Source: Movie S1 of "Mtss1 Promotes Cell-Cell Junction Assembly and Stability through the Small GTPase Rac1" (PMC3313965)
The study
The authors change the level of Mtss1 (Metastasis suppressor-1, also called Missing in Metastasis) in cultured epithelial cells, mainly the human head and neck squamous carcinoma line Scc9, and study cell-cell junctions, cell movement and the small GTPase Rac1.

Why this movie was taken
Hepatocyte growth factor (HGF) treatment of small colonies serves as a simple model for epithelial-to-mesenchymal transition. Sub-confluent cells were grown for 2 days to form colonies, then given 10 ng/ml HGF for 20 h. Three labelled panels: left, Scc9 cells; middle, Scc9 stably expressing Mtss1-GFP (about 3 times the endogenous level); right, Scc9 expressing Mtss1-K4D-GFP, with four lysines mutated in the IMD domain, defective in Rac and lipid binding, and expressed at a relatively low level. The images are greyscale and look like phase contrast; no fluorescence is shown. The frame interval, exact filming period and scale are not given.

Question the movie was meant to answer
How do the colonies and their cells behave over time in HGF, and does this differ between the three lines?

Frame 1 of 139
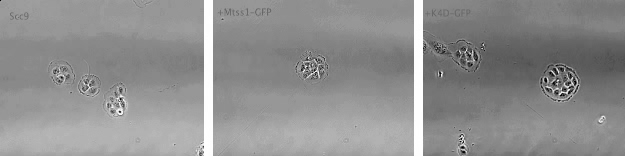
These squamous carcinoma cells still behave as an epithelium, living in small islands held together by cell-cell junctions. In epithelia generally, E-cadherin links neighbours and couples to cortical actin, while Rac1 drives Arp2/3-dependent actin assembly both at junctions and in lamellipodia at free edges. HGF, acting through the Met receptor, typically tips this balance: colonies first spread, then junctions are pulled apart and cells scatter. Mtss1 binds membrane lipid and Rac through its IMD domain, so extra Mtss1 could shift that balance, and the K4D mutant tests whether those interactions are needed.

At this point all three lines are cohesive. The Scc9 cells form three small separate islands, the Mtss1-GFP cells one compact island, and the K4D cells a larger round one plus a smaller one touching elongated cells at its side. In each island the cell bodies are packed centrally, and the outer cells extend a thin, flat lamella that forms a nearly continuous rim, as expected when protrusion is confined to free edges and suppressed at contacts. No island has clearly scattered, though whether HGF has already begun to act cannot be told. The islands differ in cell number, and larger ones may take longer to disperse, which matters for comparing lines.

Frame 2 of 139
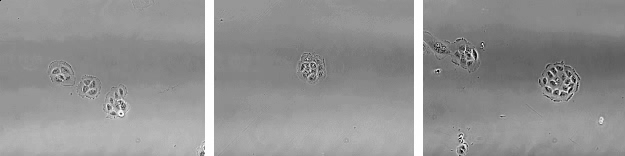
The outer cells are remodelling their free edges while the islands stay whole, so protrusion is changing before any visible loss of cell-cell contact. The clearest case is the smaller K4D island. Part of its margin, which was phase-dense all along, now spreads as a smooth, thin lamella, while dense segments persist elsewhere. The dense segments are probably ruffles, where the edge lifts and folds, and the thin part is membrane that has flattened onto the substrate as actin assembly pushes it forward. The large K4D island's rim has likewise become more broken and uneven, so neighbouring edge cells seem to protrude and retract somewhat independently.

In the Scc9 and Mtss1-GFP islands the outlines shift only modestly and the cell bodies stay packed together. No cell has left an island in any line. HGF could be driving this edge activity through Met and Rac1, but epithelial colonies also ruffle spontaneously, and one interval cannot separate the two or rank the lines.

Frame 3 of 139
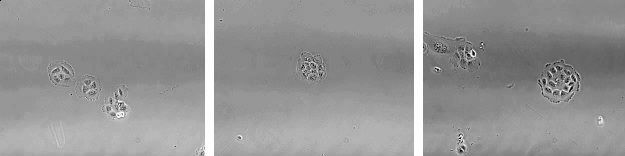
A cell in the lowest Scc9 island is dividing while still lodged among its neighbours. The single rounded, phase-bright cell at the island's edge has become two bright lobes side by side, as expected when anaphase is followed by furrowing. In phase contrast a rounded cell is bright because it is thick. Both lobes stay against the island, in line with reports that some cultured mammalian epithelial cells retain adherens junctions through mitosis, although other epithelia downregulate them as cells round (PMC7132200). One cell in the smaller K4D island has also become round and bright, probably entering mitosis, though a detaching or dying cell would look similar at this stage.

Beside that island, the elongated neighbour has broadened and spread a lamella. In the large K4D island, the previously broken rim is now a more continuous, scalloped lamella, so its edge cells are still cycling between ruffling and spreading. The Mtss1-GFP island barely changes. Division is adding cells, but no line has begun to scatter.

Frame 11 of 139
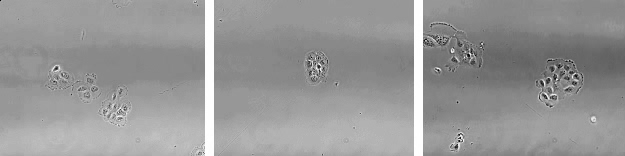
The islands are beginning to loosen, and the outer cells are spreading away from their neighbours faster than the islands can stay packed. The large K4D island has been breached: two cells at its margin part, the shared lamella between them is lost, and the notch widens into a gap that opens the interior to the outside. On the far flank a continuous lamella persists. In the smaller K4D island the cells flatten and spread apart. One outer cell extends a fan away from the cluster, and a gap opens between the island and its elongated neighbour, leaving a thin bridge. This suggests edge traction is starting to exceed what junctions can hold, plausibly through Met signalling.

In Scc9, the dividing cell's daughters have flattened back into their island, the middle island's cells have separated into a clover shape, and a cell in the uppermost island has rounded up, perhaps for mitosis. The rounded K4D cell noted earlier briefly became two stacked lobes and then lost most of its brightness, so it was probably dividing.

The Mtss1-GFP island instead elongates and stays compact, even as a cell rounds inside it, consistent with stronger cohesion, but it is only one island.

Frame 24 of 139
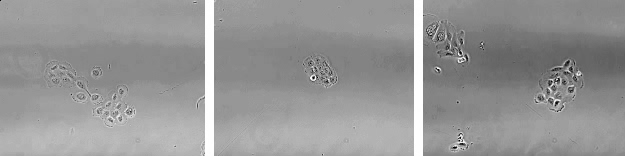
The Scc9 cells are now scattering, while the K4D cells show that a breach in a colony can be temporary. The middle Scc9 island has broken up: one cell sits alone, and others stretch into a loose chain linking the upper and lower islands. Cells are therefore exchanging neighbours as well as separating, probably because HGF-driven traction exceeds what these few junctions can hold.

In the large K4D island, the breach first widened until the island became a horseshoe, with one cell sending a thin process into the gap. Cells and lamellae then closed most of it again, so loosening here is not steady dispersal. The smaller K4D island's cells have elongated and regained contact with their large neighbours, and one of them rounded and split.

The Mtss1-GFP island turns and changes shape but loses no cell, even though two of its cells rounded and split into paired lobes almost together and a third has since rounded at the margin. Two cells in the uppermost Scc9 island also divided, and their daughters flattened back among their neighbours.

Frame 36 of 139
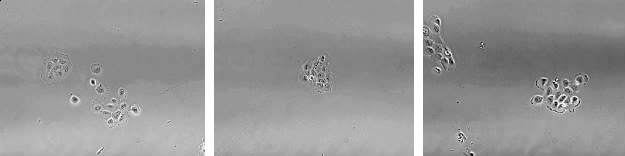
The K4D cells now pull outward individually instead of spreading as one sheet. After the breach in the large island sealed, its continuous rim broke into separate crescents, each fronting a single edge cell or a small group. Corner cells push out behind these phase-dense, probably ruffling lamellipodia, and the margin between them caves in, leaving narrow attachments to the island. This suggests each edge cell is establishing its own front, plausibly through HGF-Met signalling to Rac1, and straining its junctions. A cell at the margin rounded, divided and began flattening without leaving.

In Scc9, the chain between islands snapped. Its upper cell let go of the upper island and moved toward the other loose cells, while that island recoiled into a compact ring with a smooth rim. Scattering is therefore uneven: junctions failed at the thin link but held where cells have many neighbours. Two loose cells have rounded up, perhaps for mitosis.

The Mtss1-GFP island reshapes from an oval to a triangle and still sheds no cell.

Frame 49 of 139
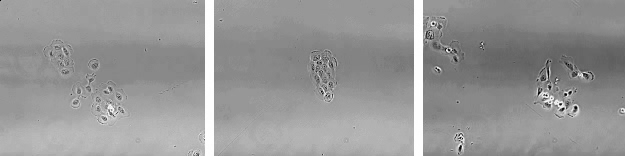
The large K4D island has now broken at one corner, and it broke as a group. The outermost corner cell kept its lamellipodium pointed outward and drew its followers into a stalk. The stalk's base then parted, freeing a small cluster. Junctions inside the cluster survived longer than the stretched attachment to the island, but its cells now pull in opposite directions, joined by a thin bridge.

The remaining island opens into a crescent as several cells round up. At least three of these split into paired daughters, so this is mitosis, not death. One of them was the island cell at the base of the stalk: it was still stretched toward the cluster when the contact thinned, was round one frame later and then divided. Traction therefore came first, but that cell's entry into mitosis may have helped the last attachment fail.

In Scc9, all three loose rounded cells divided, each within about four frames of rounding. The daughters of the last one lie against the lower island, where other rounded cells also sit. The upper island draws out a tail, then partly shortens without losing a cell.

The Mtss1-GFP island elongates into a column, still intact.

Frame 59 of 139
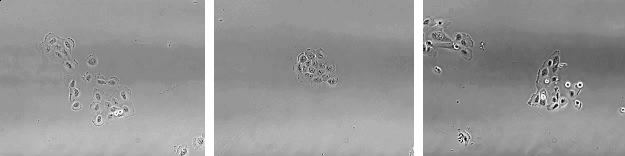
The K4D cells can rejoin after scattering. The freed cluster's thin bridge snapped. Two of its cells then turned back and docked with the upper arm of the island, while the third, left alone, moved back toward the lower cells. By the end, the upper arm's lamella again runs down to the lower group. These cells can evidently still form new contacts, probably through cadherins, so the K4D phenotype here looks like unstable cohesion rather than lost adhesion.

Mitosis adds to the turnover. One cell rounded up away from the island, split into two lobes and spread again beside neighbours. Two more are round and separated at the margin, probably in mitosis, though detachment is possible; one of them is the cell left alone when the bridge snapped.

In Scc9, the upper island again draws out a tail toward the loose cells, and the lower island spreads loosely. The Mtss1-GFP column rounds back into a compact island, still intact: its cells move and rearrange without parting, so its cohesion is not simple immobility.

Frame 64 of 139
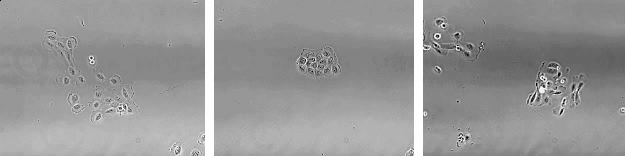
Division in the K4D line is now producing motile cells that do not stay in the colony. Both rounded cells at the island's margin split into paired lobes, one shortly after the other, so they were in mitosis and not detaching. The daughters quickly elongated side by side, with lamellae at their ends. This strip of cells touched the island briefly, then a gap opened again, so cells spreading after mitosis make contacts that do not yet hold, perhaps because new junctions are still weak. A cell in the upper arm also rounded and divided without leaving, so division alone does not cause scattering. That arm shortened as its tip cell swung across the top, leaving the remaining island shorter but full of gaps.

In Scc9, the upper island thins into a chain toward the loose cells, and one solitary cell rounds up and divides. The Mtss1-GFP island flattens into an oval and draws its protruding edge cell back among its neighbours, again losing none.

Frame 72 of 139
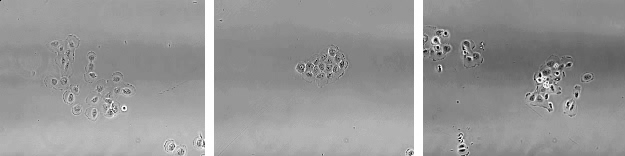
The K4D cells are separating from one another faster than from the colony as a whole. The detached strip split into an upper and a lower pair as lamellae pushed out at opposite ends. The upper pair then parted: one cell headed back and docked on the island's upper arm, while the other moved off and now spreads around most of its edge, with no clear front. The lower pair briefly grouped with an elongated neighbour, until one cell pulled away. Another elongated cell rejoined the island. Contacts still form but seldom last, which supports unstable cohesion; probably each cell's own protrusion outpulls young junctions. The smaller K4D island also lost a small cluster when its linking bridge gave way.

In Scc9, the solitary cell's two daughters flattened but stay close together, while the upper group shortens and loosens. A cell beside the lower island has rounded up, perhaps for mitosis, although detachment is possible.

The Mtss1-GFP island stretches from an oval into a wedge, and even the cells at its tips remain attached.

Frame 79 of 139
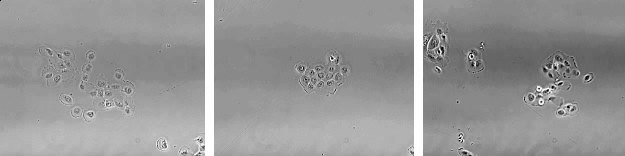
The large K4D island has split in two, but each part still acts as a group. While its upper cells spread a shared lamella away from the island, the waist thinned until a gap opened between upper and lower cells, with at most a slender contact left at one side. Opposed traction probably caused this.

Contacts also changed partners. One lower cell stretched toward the outlying pair, pulled free and joined it; the island cell behind it drew back and rounded up. With another rounded cell nearby, this probably marks mitosis, though neither has visibly divided. Two loose cells met and touched the upper group; one docked and the other left. K4D cells still make contacts but hold them only briefly.

In Scc9, the rounded cell split into two lobes and its daughters flattened against the lower island, so it was in mitosis and not detaching, and the upper group stays loose.

The Mtss1-GFP island broadens as its corner cells push outward with lamellae. Its uppermost cell rounded, probably for mitosis, and stayed attached. Its junctions seem to yield without breaking.

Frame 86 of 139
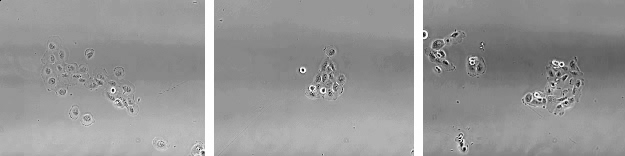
The Mtss1-GFP island loses a cell for the first time, so its cohesion is strong but not absolute. A corner cell rounded up and stayed where it was while the island drew away, leaving it alone. Rounding, probably for mitosis, reduces spreading and may have weakened its contacts just as neighbours pulled; early death is also possible, since it has not divided. The island's top cells stretch into a stalk that still holds, and two basal cells have rounded within the group.

The K4D cells do the opposite and reassemble, so the split I described was reversible. The outlying cells rejoined the lower group, while two loose cells bridged to the upper one, making a ring whose central gap then partly filled. One rounded lower cell divided and its daughters began flattening; the other remains round. Two upper cells rounded, and one now appears to be dividing. The smaller island keeps loosening.

In Scc9, loose cells again link the upper and lower groups in a chain.

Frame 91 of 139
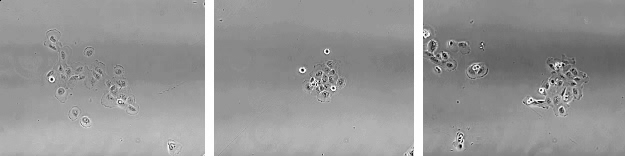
The Mtss1-GFP island loses a second cell in the same way as the first, suggesting that rounding is a weak point in an otherwise strong cohesion. The cell at the tip of the stalk held on while spread, then rounded abruptly. As it did, the stalk cells recoiled into the island and left it in place, so the stalk was under tension. The first lost cell is still round and undivided, making simple mitosis less certain there. The two basal cells that rounded within the group both split and began to respread without leaving, perhaps because more neighbours hold them, and another cell has rounded beside them.

In K4D, both upper rounded cells divided almost together, and their daughters are flattening among neighbours. The island stays joined, but gaps persist between its cells. In the smaller island, one cell let go of its large neighbour and moved off with the outer cell, spreading its own lamella, so the breakup continues in pairs.

In Scc9, the rounded lower cell divided and its daughters flattened in place. The chain thins to a faint, stretched link between the groups, while the upper cells stretch into a column behind a broad leading lamella.

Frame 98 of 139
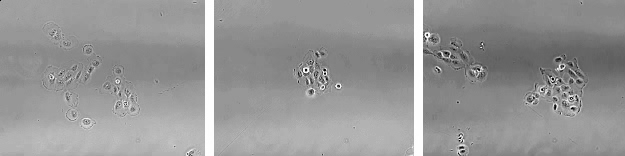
The Mtss1-GFP island recovers the cells it lost, so separation around rounding is often temporary. The cell left behind when the stalk recoiled divided, which confirms mitosis, and its daughters flattened side by side as the island's lamella spread up to meet them. The island also advanced over the other lost cell, now among its neighbours but still round and undivided. This suggests these cells readily re-form contacts, probably through cadherins.

Rounding again proves a weak point: an outer cell drew away on a thin, stretched neighbour, then rounded as the link parted and the neighbour recoiled. Here separation had begun before rounding, so traction contributed too. Two other rounded cells split without leaving, one deep in the group and one near its margin, so mitosis alone is not enough to detach a cell.

In K4D, the smaller island reassembles: its cells realign into a strip touching their large neighbour, the pair that left rejoins the strip, and its far end now reaches the cluster shed earlier. The large island remains joined but gapped. In Scc9, the column breaks and frees three upper cells, while the link to the lower group is drawn out into a thin process that finally snaps, so the groups are now separate.

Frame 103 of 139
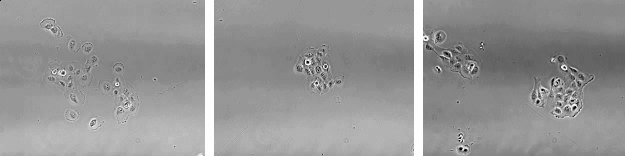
The Mtss1-GFP island takes back its last separated cell, again with mitosis bracketing the separation. The outlying rounded cell split into two lobes, and its daughters spread while the island's lamella reached toward them, so they now form a short chain attached at its lower corner. A second rounded cell, at the lower margin, also divided, and its daughters are flattening in place. Respreading probably restores the membrane contact that cadherin junctions need. The first cell lost earlier, now inside the group, stays round and undivided throughout, so mitotic delay or damage becomes more plausible.

In K4D, lower cells of the large island pack behind a shared lamella while the upper ones thin into a strand. A flanking pair elongates behind a widening gap, and an edge cell sends out a long process, so cohesion varies within one colony.

In Scc9, the freed trio divides its loyalties: two cells stay together behind one broad lamella, while the third leaves them and moves toward a solitary cell, bringing their lamellae close together. A cell in the left group has rounded beside a smaller bright body left there since an earlier division; it has not split, though mitosis is likely.

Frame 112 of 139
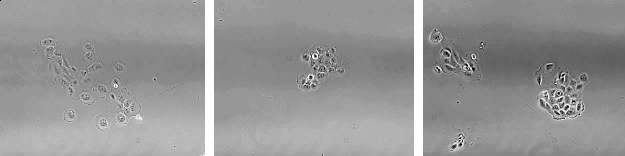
The Scc9 cells can reassemble as well as scatter. The two cells that had moved away together reversed course while the left group stretched toward them, and by the end they form one loose strand. The third cell of that party instead touched the solitary cell it had approached. The rounded cell in the left group split into two lobes, and its daughters flattened among their neighbours.

The large K4D island again trades partners. Its upper strand parted from the spread tip cell and recoiled, carrying the rounded cell back to the island, so the link was under tension. A bright seam then crossed the rounded cell and two dark lobes spread side by side, so it probably divided. The solitary cell turned its lamella toward a flanking cell, which stretched to meet it and let go of the island to join it. New contacts thus form as old ones fail, probably because protrusive pull outmatches young junctions.

The Mtss1-GFP island briefly lost an outer cell but regained it. This cell was a spread daughter, not a rounded one, so separation does not require rounding. Its lower cells now hang by a narrow waist, with one rounded among them; whether this holds is open. The round cell higher up remains undivided.

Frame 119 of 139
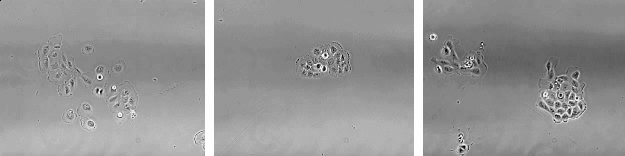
The Mtss1-GFP island pulls its trailing group back in, answering the question left open: the narrow waist held. It shortened and broadened until the lower cells lay alongside the rest in one wide oval, so these junctions bear tension long enough for the group to contract back. Rounded cells remain within it.

The large K4D island also regains cells. The outlying pair moved back, and by the end one elongated cell rests on the island's top, while the lower cells stay closely packed. Projecting edge cells still give it an uneven outline. In the smaller island, the outlying cell abruptly rounds up, perhaps for mitosis.

In Scc9, a loose cell beside the lower island rounded and split into two lobes, so division continues without neighbours. Two others rounded but have not divided. A bright body at that island's margin broke into granules, suggesting cell death. Two solitary cells touched lamellae, yet the strand and lower island remain apart.

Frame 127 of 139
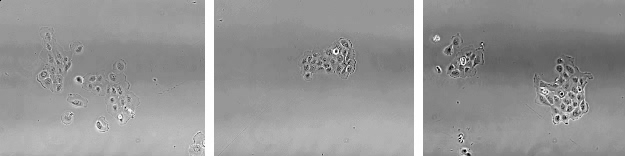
The Mtss1-GFP island completes mitosis inside the group without losing a cell. Of the two rounded cells at its lower margin, at least one split into small lobes, and both sites then flattened among their neighbours within a few frames. The island meanwhile stretches into two lobes with a thinner middle, yet the dividing cells' position in that middle did not become a break, probably because neighbours on several sides held on. A lower corner cell now bulges outward and thickens, perhaps starting to round, but stays attached. The upper round cell remains undivided.

In Scc9, the paired lobes flattened as expected after division, a second loose rounded cell split beside them, and these cells joined the lower island. The left group's strand reached toward them and nearly bridged the groups, then drew back, leaving one cell between them rounded and alone. Contact is again lost around a thin link.

The large K4D island stays joined, but edge cells pull it into sharp corners. The smaller island tightens around its bright cell, while two elongated cells lie apart. The outlying cell that rounded has neither divided nor respread and looks small and granular, so it is more likely dying than in mitosis.

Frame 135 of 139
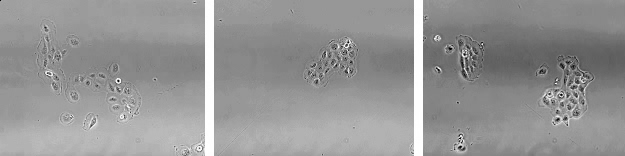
Scc9 cells can divide without neighbours and meet them again as they respread. The lone cell between the groups split into two lobes, and its daughters flattened against the lower group's outermost cells. A cell in the left group also rounded and began to split, but stayed among its neighbours, so mitosis neither requires nor guarantees separation. One solitary cell moved up until its lamella lay close to the left group; another shifted its broad lamella to its opposite side, so its polarity is not fixed, perhaps because Rac1 activity relocates.

The large K4D island loses a cell again: a corner cell stretched away along the flank, its link parted and it drew in, now alone, while two round cells beside the break stayed attached. One of these has been round for far longer than the divisions seen here take, so mitosis alone does not explain it. The smaller island did the opposite, packing into an elongated strip behind a nearly continuous lamella, with one spread cell still apart.

The Mtss1-GFP island bends into a thicker arch without losing a cell. Its bulging corner cell did not round and remains attached. The upper cell that stayed round for about 50 frames abruptly lost its bright halo without visible daughters, so it has either respread or died. A second cell rounded beside it and became two lobes about six frames later, probably a division.

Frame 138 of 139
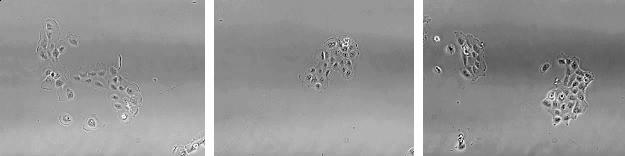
The left Scc9 group comes apart beside a dividing cell, so my last note's "stayed among its neighbours" held only briefly. As that cell resolves into two lobes, the cells above draw together upward, opening a gap. The daughters stay with a neighbour below and begin flattening behind a fan-shaped lamella. Rounding probably weakened the link just as neighbours pulled. A rounded cell at the lower group's edge also splits, but its daughters flatten there without detaching, so the outcome probably depends on surrounding contacts and tension.

The Mtss1-GFP arch deepens as its lower lobe spreads outward and its middle narrows, yet it loses no cell.

In K4D, the solitary cell redistributes its lamella without rejoining. The large island keeps its angular, indented margin, and its two rounded cells remain undivided and attached.

As the movie nears its end, Scc9 is most dispersed, K4D intermediate and Mtss1-GFP most cohesive. With so few islands of unequal size, this suggests rather than proves that Mtss1 strengthens cohesion through its IMD interactions, particularly as K4D is expressed at a relatively low level.

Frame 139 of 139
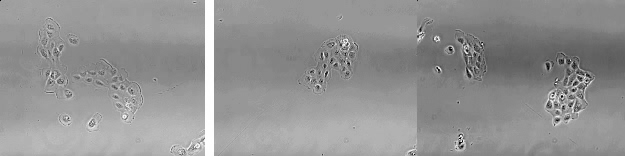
The islands keep their arrangement as the movie ends, and only cell edges and a few contacts change. In Scc9, the upper cells of the left group extend back down toward the daughters and their neighbour, so the gap opened by division has narrowed and the margins now seem to meet. That fits the repeated loss and regain of contact seen earlier, although one frame cannot show whether the junction will hold. The lower group's margin has a thick, phase-dense edge, probably a ruffle, and one solitary cell has drawn its broad lamella into an angular shape.

The Mtss1-GFP arch keeps its cells, and the small bright lobes at its top, probably recent daughters, stay attached. The solitary K4D cell has pulled in its lamella and remains apart, while the two rounded island cells have still not divided. The elongated cell now seen beyond the smaller K4D island is exposed by the missing panel divider, so it is not evidence of migration. The earlier ranking of the lines is unchanged.

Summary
Cohesion in these colonies reflects a contest between cell-cell junctions, which in epithelia generally rely on cadherin and cortical actin, and lamellipodial traction, which HGF probably raises through Met and Rac1. At frame 1 all three lines form compact islands with lamellae at their free edges. By frame 11 islands loosen. Scc9's middle island breaks up by frame 24, and its cells then scatter, form chains and partly regroup. The large K4D island is breached from about frame 6 and reseals by frame 24, pulls outward as separate edge cells at frame 36, sheds a cluster at frame 44, splits by frame 79 and rejoins by frame 86. The Mtss1-GFP island changes shape continually but stays together, losing single cells between frames 79 and 104 and regaining them by frame 112. Cells divide in all three lines, usually splitting within two to four frames of rounding and respreading beside neighbours. At frame 139 Scc9 forms loose groups and solitary cells, K4D is a gapped, angular island with separated cells nearby, and Mtss1-GFP is a cohesive arch. Times are frame numbers because the interval is not given.

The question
The movie answers this partly. The lines do behave differently in HGF: Scc9 scatters (frames 24, 36, 79), Mtss1-GFP deforms but largely holds together (frames 36, 79, 112, 139), and K4D repeatedly breaks and rejoins (frames 24, 44, 59, 79, 86). This suggests that extra Mtss1 strengthens cohesion and that its IMD interactions with Rac or lipid contribute. In nasopharyngeal carcinoma cells, too, Mtss1 promoted E-cadherin accumulation at junctions and the same K4D mutation strongly impaired this (PMC10618355). Only one Mtss1-GFP island and a few islands of unequal size are shown, however, and K4D's lower expression could explain its weaker effect. No untreated control is shown, so HGF dependence is not tested, and phase contrast reports neither junction proteins nor Rac activity.

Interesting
Rounding can expose weak links. Mtss1-GFP cells at tips or corners were left behind on rounding (frames 81, 91), while cells deep in the group usually stayed, and a K4D stalk gave way as its base cell rounded (frame 44). It is not required, since a spread Mtss1-GFP daughter also separated for a time (frame 104). Few neighbours plus tension may decide the outcome. I am moderately sure. Test: score detachment against neighbour number, with mitotic and E-cadherin reporters and laser cutting of links.

Scattering is reversible. K4D cells redocked (frames 59, 86, 98) and Scc9 groups partly reassembled (frames 112, 139), so adhesion competence persists and contact lifetime may be what differs. I am confident about recontact, less so about mechanism. Test: measure contact lifetimes with labelled E-cadherin and a Rac1 biosensor, at matched expression and with or without HGF.

Some cells stay round far longer than a division takes. One Mtss1-GFP cell was round and undivided from frame 81 to 130, then lost its halo without visible daughters. Smaller undivided round bodies also lasted 25 frames or more in Scc9 (about 96–121) and in the large K4D island (about 105–139), so this is not peculiar to Mtss1-GFP. Mitotic delay, cell death or one cell lying on or inside another could explain it. I am fairly sure of the duration, unsure of the cause. Test: time mitosis with a histone reporter and a death marker across many cells of each line.

